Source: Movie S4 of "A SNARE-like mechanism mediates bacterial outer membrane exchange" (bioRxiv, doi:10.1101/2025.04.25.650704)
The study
The authors use cryo-electron microscopy, photobleaching and single-particle tracking to study how neighbouring cells of this bacterium exchange outer membrane contents, a process that needs the surface proteins TraA and TraB.

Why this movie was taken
It is the inner-membrane control for a matching recording of an outer-membrane reporter. The cells express SS-IM-PAmCherry, a photoactivatable mCherry carrying a signal that places it in the inner membrane. A brief 405-nm pulse switches on a few molecules at random; a 561-nm laser in TIRF mode then excites them, so only a thin layer of each cell next to the coverslip is lit. Cells lie on a 1.5% agar pad, and the analysis used isolated cells. Single greyscale panel: bright signal is activated PAmCherry, and an isolated spot is treated as one particle. Recorded at 67 Hz (15 ms per frame) and played in real time; 100 frames. No clock or scale bar is visible in the frames supplied.

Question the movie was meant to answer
How do individual inner-membrane reporter particles behave over time within a cell: do they stay in place or change position, and in what manner?

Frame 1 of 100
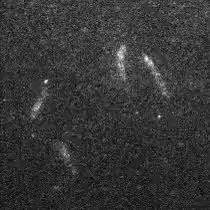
Each Myxococcus xanthus cell is a slender Gram-negative rod with two membranes separated by a periplasm containing the peptidoglycan wall. Outer membrane exchange begins when TraA and TraB on touching cells recognise each other; in earlier work, outer membrane lipids and proteins passed between cells within minutes while an inner membrane mCherry reporter stayed put (PMC3721248). SS-IM-PAmCherry reports on that inner membrane. Its anchor is not stated here. The mCherry reporters in that earlier work used a type I signal sequence for the inner membrane and a type II (lipoprotein) one for the outer, so this one may be held by a membrane-spanning segment or a lipid tail. Either would probably leave it free to diffuse in the bilayer unless something holds it. The control therefore asks whether a simple inner membrane passenger wanders or stays fixed, as a baseline for the outer membrane reporter.

At the start, four well-separated cells carry signal along much of their visible length, consistent with reporter spread through the membrane rather than gathered at one site. The signal is uneven, with brighter patches toward one end in several cells, notably the two neighbours in the close-up. These patches probably combine several activated molecules, some cell autofluorescence and uneven contact with the thin TIRF layer, so they need not be clusters. A compact spot lies just beyond one cell's visible end, perhaps at its pole, and another lies away from any visible cell, so probably on the coverslip or agar. A single 15 ms exposure cannot show mobility.

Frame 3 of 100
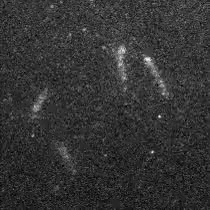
The reporter stays spread through the membrane over these 30 ms, and no isolated particle can yet be followed inside a cell. The patches along each cell change in relative brightness between exposures, and the left member of the neighbouring pair shows more signal toward its dimmer end. Diffusing molecules could cause this, but so could blinking and photon noise. In other bacteria, small inner membrane proteins often move about 0.1 µm in one such exposure, so overlapping molecules would blur together.

The compact spot beyond one cell's end dims in place and then disappears, without a visible path into the cell. Blinking or bleaching is the simplest reading, though a molecule leaving the TIRF layer is possible; its polar location remains unproven. The off-cell spot below the pair holds its position, so the field is steady. Other spots flash on away from visible cells, probably fluorophores or contaminants on the glass, and say little about membrane mobility.

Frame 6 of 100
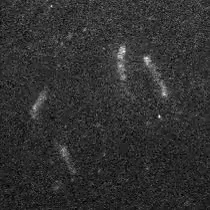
The reporter is still spread along the inner membrane of all four cells, and no single particle can be followed over these 45 ms. In the right member of the pair, the end nearer its neighbour dims and then recovers, while the opposite end brightens in the last exposure. Molecules diffusing in and out of these regions could do this, but so could blinking, and one flicker gives no direction of travel. Gliding is not the cause: M. xanthus typically crawls a few micrometres per minute, only a few nanometres here.

The off-cell spot below the pair offers a useful comparison, because it stays compact and in place throughout, as a stuck fluorophore should. No patch inside a cell is so sharp or steady, which fits mobile reporter but could also reflect many overlapping molecules. Faint, intermittent signal beyond the left neighbour's dimmer end suggests that this cell extends further, probably lifting out of the TIRF layer.

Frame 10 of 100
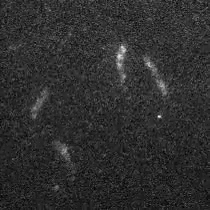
The inner-membrane reporter keeps rearranging within cells whose outlines stay fixed over these 60 ms, as expected if molecules diffuse in the bilayer, although no single track is resolved. In the right member of the pair, a compact patch sits at the end farther from its neighbour for about three exposures. It then fades while signal just inside that end strengthens. A molecule or small group may have moved off the pole into the cell body, but blinking or bleaching would look the same. The patch at the opposite end also shifts slightly inward.

Not all regions change this fast. The left member's brighter end stays about twice as bright as its dimmer end in every exposure, even though the dim gap below it shifts. So that stretch of membrane holds more visible signal for now, either because more activated molecules lie there or because it sits closer to the glass.

The lowest cell's signal becomes weighted toward one end as its other half dims, too briefly to call directed movement. The off-cell spot below the pair remains sharp and in place, so stage drift does not explain the changes inside cells.

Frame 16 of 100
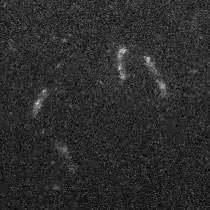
The inner-membrane reporter still redistributes over these 90 ms, but some patches last longer than others. In the left member of the pair, the brighter end keeps its lead, weakening slightly in the last exposure, while a second, compact patch near the lower end stands out in about five consecutive exposures. That is too short to show tethering. Slowed molecules, repeated arrivals at a curved end or closer contact with the glass could all produce it. In the right member, signal at the pole farther from its neighbour returns for two exposures and then fades, leaving a patch just inside. Because this pattern repeats, exchange between pole and cell body or blinking at the pole is as likely as one departure. The leftmost cell also carries a patch near mid-cell that brightens over these exposures.

The off-cell spot below the pair stays in place, dims in one exposure and is gone by the last. That abrupt loss fits bleaching or blinking of a stuck fluorophore, whereas the cells' patches vary without a clean loss, as expected for many overlapping molecules.

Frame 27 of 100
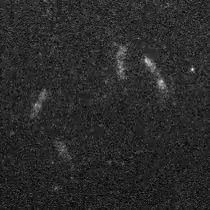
The inner-membrane reporter remains spread along all four cells over these 165 ms, while the left member of the pair loses its rich regions. Its brighter end drops by nearly a third, and its lower-end patch flares once more, then fades. The result is a dimmer, more even signal, which weakens the case for tethering at either end. In the right member, a patch just inside the pole farther from its neighbour grows to about twice the brightness of the cell's middle and stays in nearly the same place for about eight exposures. That could reflect slower molecules or continual replacement of passing ones, but closer contact with the glass or local autofluorescence would also hold a patch still. The leftmost cell's mid-cell patch also persists.

The left neighbour and the lowest cell are now about a quarter dimmer overall than at the start, probably because activated PAmCherry is bleaching. This thinning has not yet exposed a single particle to follow. The off-cell spot below the pair comes back weakly for two exposures and then stays dark, so its earlier disappearance was a blink. The sharp point beyond the right neighbour lies outside any visible cell, so it says nothing about reporter mobility.

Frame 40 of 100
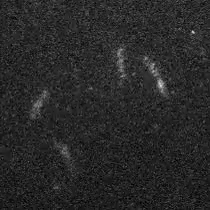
The inner-membrane reporter stays spread along all four cells over these 195 ms, and its patches differ in how long they last. In the right member of the pair, the patch just inside the pole farther from its neighbour weakens, blends into nearly even signal, then returns in about the same place. The opposite end also brightens and dims, but not in a consistent seesaw, so there is no sign of a group shuttling between poles. Fast molecules repeatedly crossing a stretch of membrane that is better lit or closer to the glass would give this pattern, as would blinking. A stably held bright particle is less likely, though one that blinks remains possible. The leftmost cell's patch near mid-cell is steadier: it stays about one and a half times as bright as the rest of the cell throughout. It could be a stretch nearer the glass, or a place where molecules linger.

The lowest cell's far half regains faint signal after a brief dip, so redistribution or blinking adds to the bleaching there; the cell as a whole is still about a fifth dimmer than at the start. A faint off-cell spot below it also flickers in place, showing that intermittent light alone does not demonstrate movement. Individual paths remain unresolved.

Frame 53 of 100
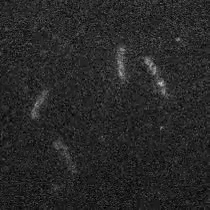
The inner-membrane reporter still fills all four cells without a resolved single-particle path over these 195 ms, but one site in the right member of the pair keeps reappearing. Its patch, just inside the pole farther from its neighbour, fades into the cell's general signal, then returns as a sharp, briefly doubled spot in about the same place and persists to the end. A site that regains signal this often is probably a lasting feature: a stretch of cell closer to the glass, local autofluorescence, or a region where molecules pause. The sharp return keeps a blinking, slow-moving molecule possible. No patch is seen travelling there.

The leftmost cell's patch, steady for about 0.7 s, shifts slightly to the middle of the cell and then weakens in the last exposures. A fixed feature of the cell would not be expected to leave, so this patch more likely contained reporter that lingered and then dispersed or bleached.

The left neighbour's signal shifts from one end to a more even spread, and the lowest cell again shows signal to its far end, which fits fluctuating, mobile reporter. Both cells remain about 30% dimmer than at the start, so bleaching has also thinned them. Mobility remains an inference, since overlapping molecules and blinking could give the same picture.

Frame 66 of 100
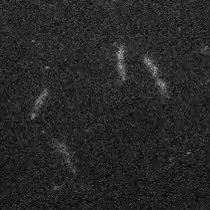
The inner-membrane reporter keeps its spread along all four cells after about one second, and the leftmost cell has now lost the mid-cell patch it held through the first 0.75 s. Its signal is nearly even by the end, so that rich site was temporary. In the right member of the pair, the recurring patch inside the pole farther from its neighbour fades, returns sharply, then merges into a broader band. This weakens a single stably held bright particle, but still fits a favoured viewing spot with molecules passing through or blinking. The left member's earlier bright end lights up again for several exposures, so signal can return to a region that had dimmed. That member also shows one sharp spot near its lower end that is soon lost in more even signal, too brief to give a path.

In another M. xanthus study, PAmCherry particles chosen for tracking stayed in focus for 0.4-1.2 s (PMC11444678), so the cells' lasting glow probably comes from many activated molecules, autofluorescence, or both. That background would hide individual tracks. Sharp off-cell spots appear at several different places beyond the right neighbour. They could be separate fluorophores or drifting ones, so not all of them are safe fixed references.

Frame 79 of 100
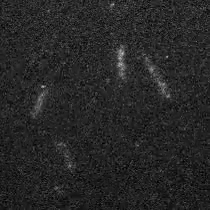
The inner-membrane reporter remains spread along all four cells over these 195 ms, still without a resolved single-particle path. In the right member of the pair, the recurring patch inside the pole farther from its neighbour is strong at first, then broadens toward that pole and fades. A small spot is left at the tip, where one also appeared briefly while the patch was bright. Molecules diffusing between cell body and pole could do this, but because both sites have lit up together, it need not be one particle moving outward. This cell's opposite end also ends dimmer, so the tip has not clearly gained what the other end lost.

A sharp spot recurs just beyond the upper end of the leftmost cell, holding its place for several exposures. It lies slightly off the cell's axis, so a fluorophore on the glass is more likely than a reporter held at the pole.

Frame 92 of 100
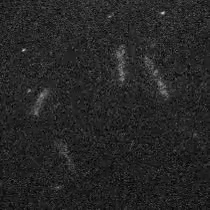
The reporter remains spread along the inner membrane of all four cells, and its local maxima keep redistributing without a resolved single-particle path. In the right member of the pair, the end nearer its neighbour, dim in the last note, regains signal and peaks as a compact spot, then fades within about 30 ms while patches stand out at mid-cell and farther along. Rapid diffusion could carry molecules along the cell this way, but several patches are lit at once, so the sequence cannot be read as one particle travelling. At the opposite pole the sharp spot softens, but the tip stays brighter than it was at mid-movie through nearly the whole interval, about 0.2 s. Several molecules may be visiting or lingering there, or the tip may have settled closer to the glass.

Beside the leftmost cell, the sharp spot at its upper end disappears, and spots then appear progressively farther from the cell. These could be separate fluorophores or one moving freely outside it, which weakens my suggestion of a fluorophore fixed on the glass. Either way, they do not report inner-membrane movement.

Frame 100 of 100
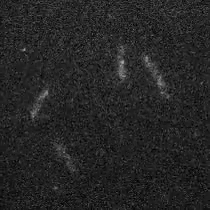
The inner-membrane reporter ends the movie still spread along all four cells, with bright spots that flare and fade but trace no long path. In the right member of the pair, the recurring patch inside the pole farther from its neighbour sharpens for about three exposures, then blends into a broader band, while the tip beyond it finally dims. The opposite end lights up at the same time as the patch, so one particle cannot explain both. The left member's signal becomes weighted toward its lower half in the last two exposures, too briefly to show directed transport.

Over 1.5 s, no cell keeps its reporter at one site to the end, which fits molecules diffusing in the inner membrane. It does not fit perfectly free mixing on its own, because the leftmost cell held a patch for about 0.75 s and the right member's patch kept returning. Local pauses, or stretches lying closer to the glass, could explain these. All four cells are dimmer than at the start, by about a fifth to two fifths, as expected if activated PAmCherry bleaches. Overlap and blinking still hide the individual tracks needed to decide.

The spot well away from the leftmost cell stays in one place through these exposures, as a fluorophore stuck to the glass would. It says nothing about whether the earlier, nearer spots were moving.

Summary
Myxococcus xanthus shares outer membrane contents when TraA and TraB on touching cells recognise each other; in earlier work, an inner membrane reporter stayed put (PMC3721248). SS-IM-PAmCherry marks that inner membrane, and the cells here lie apart, so the movie tests movement within a cell, not exchange. At the start, four cells carry reporter along their visible length, with uneven patches. By 0.14 s, most patches have changed while cell outlines stay fixed, so gliding and stage drift do not explain the change. The left member of the pair keeps a brighter end for about 0.25 s, which then dims by nearly a third. The leftmost cell holds a patch near mid-cell for about 0.75 s before it disperses or bleaches. From about 0.2 s onward, a patch inside one pole of the right member fades and returns in nearly the same place. At 1.5 s signal is still spread along each cell, but each cell is about a fifth to two fifths dimmer, as bleaching would leave it. Probably many activated molecules diffuse through the bilayer and blur together in each 15 ms exposure. Autofluorescence, blinking and noise could contribute to both the lasting glow and its flicker.

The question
The movie answers the question partly. The reporter probably changes position by undirected diffusion along the inner membrane. Inside the cells, local brightness fluctuations lose about half their correlation in 45 ms and nearly all of it by about 0.12 s; the empty background shows almost no such memory, so these are not just camera noise. Only a few bright maxima, about a dozen, can be followed for four or more exposures, more than the two or so expected by chance. Their displacement grows with time (mean squared displacement rises about 2.5-fold from 15 to 45 ms), whereas a fixed spot added to the same images stays put. I saw no sustained directed movement. Frames 1, 10, 40, 66 and 100 support this reading: cells stay in place with signal along their length, while the brightest regions change. However, these paths are short, may join different molecules, and carry no length scale, so the movie cannot establish free diffusion, measure its speed or exclude blinking. The longer-lived patches in the leftmost and right cells leave local slowing possible. In Bacillus subtilis, a lipid-anchored membrane protein showed both a mobile pool, at about 0.5 µm²/s, and a nearly immobile one (PMC6120080). Longer tracks from sparser activation, or the study's own tracking analysis, would be needed to decide.

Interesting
1. Two sites outlast the general flicker. The leftmost cell keeps a mid-cell patch, about one and a half times as bright as the rest, from frame 1 to about frame 50. In the right member, signal keeps returning just inside the pole farther from its neighbour (clear in frame 40). Molecules could pause there, but closer contact with the glass or autofluorescence is also possible, though the leftmost patch's later loss argues against a fixed feature. I am fairly confident of both patches, but not of pausing. Tests: record the sites before activation, add a cytoplasmic control dye and map local diffusion from sparse tracks.

2. Cell signal outlasts 1.5 s without thinning to isolated particles, although it falls by about 20-40%. The matching outer-membrane recording shows the same lasting, flickering glow, so it is not peculiar to the inner membrane. Dense activation, autofluorescence or both could sustain it. I am fairly sure of the persistence but not the source. Tests: image cells lacking PAmCherry, vary the 405-nm dose and record until bleached.

3. Off-cell spots recur, including a faint one below the lowest cell in frames 1, 10, 40, 66 and 100. They are probably fluorophores or contaminants on the glass. In other bacteria, fluorophores from glass, agarose and growth medium blink under 561-nm light; medium-derived ones bind the cell envelope, and such spots in unlabelled bacteria can be indistinguishable from single PAmCherry (PMC6145920). Some flicker on the cells could have the same origin. Shed membrane or lysis debris containing reporter is a speculative alternative. Tests: image a blank pad, washed cells and reporter-free cells, then combine a membrane dye with cryo-electron microscopy.

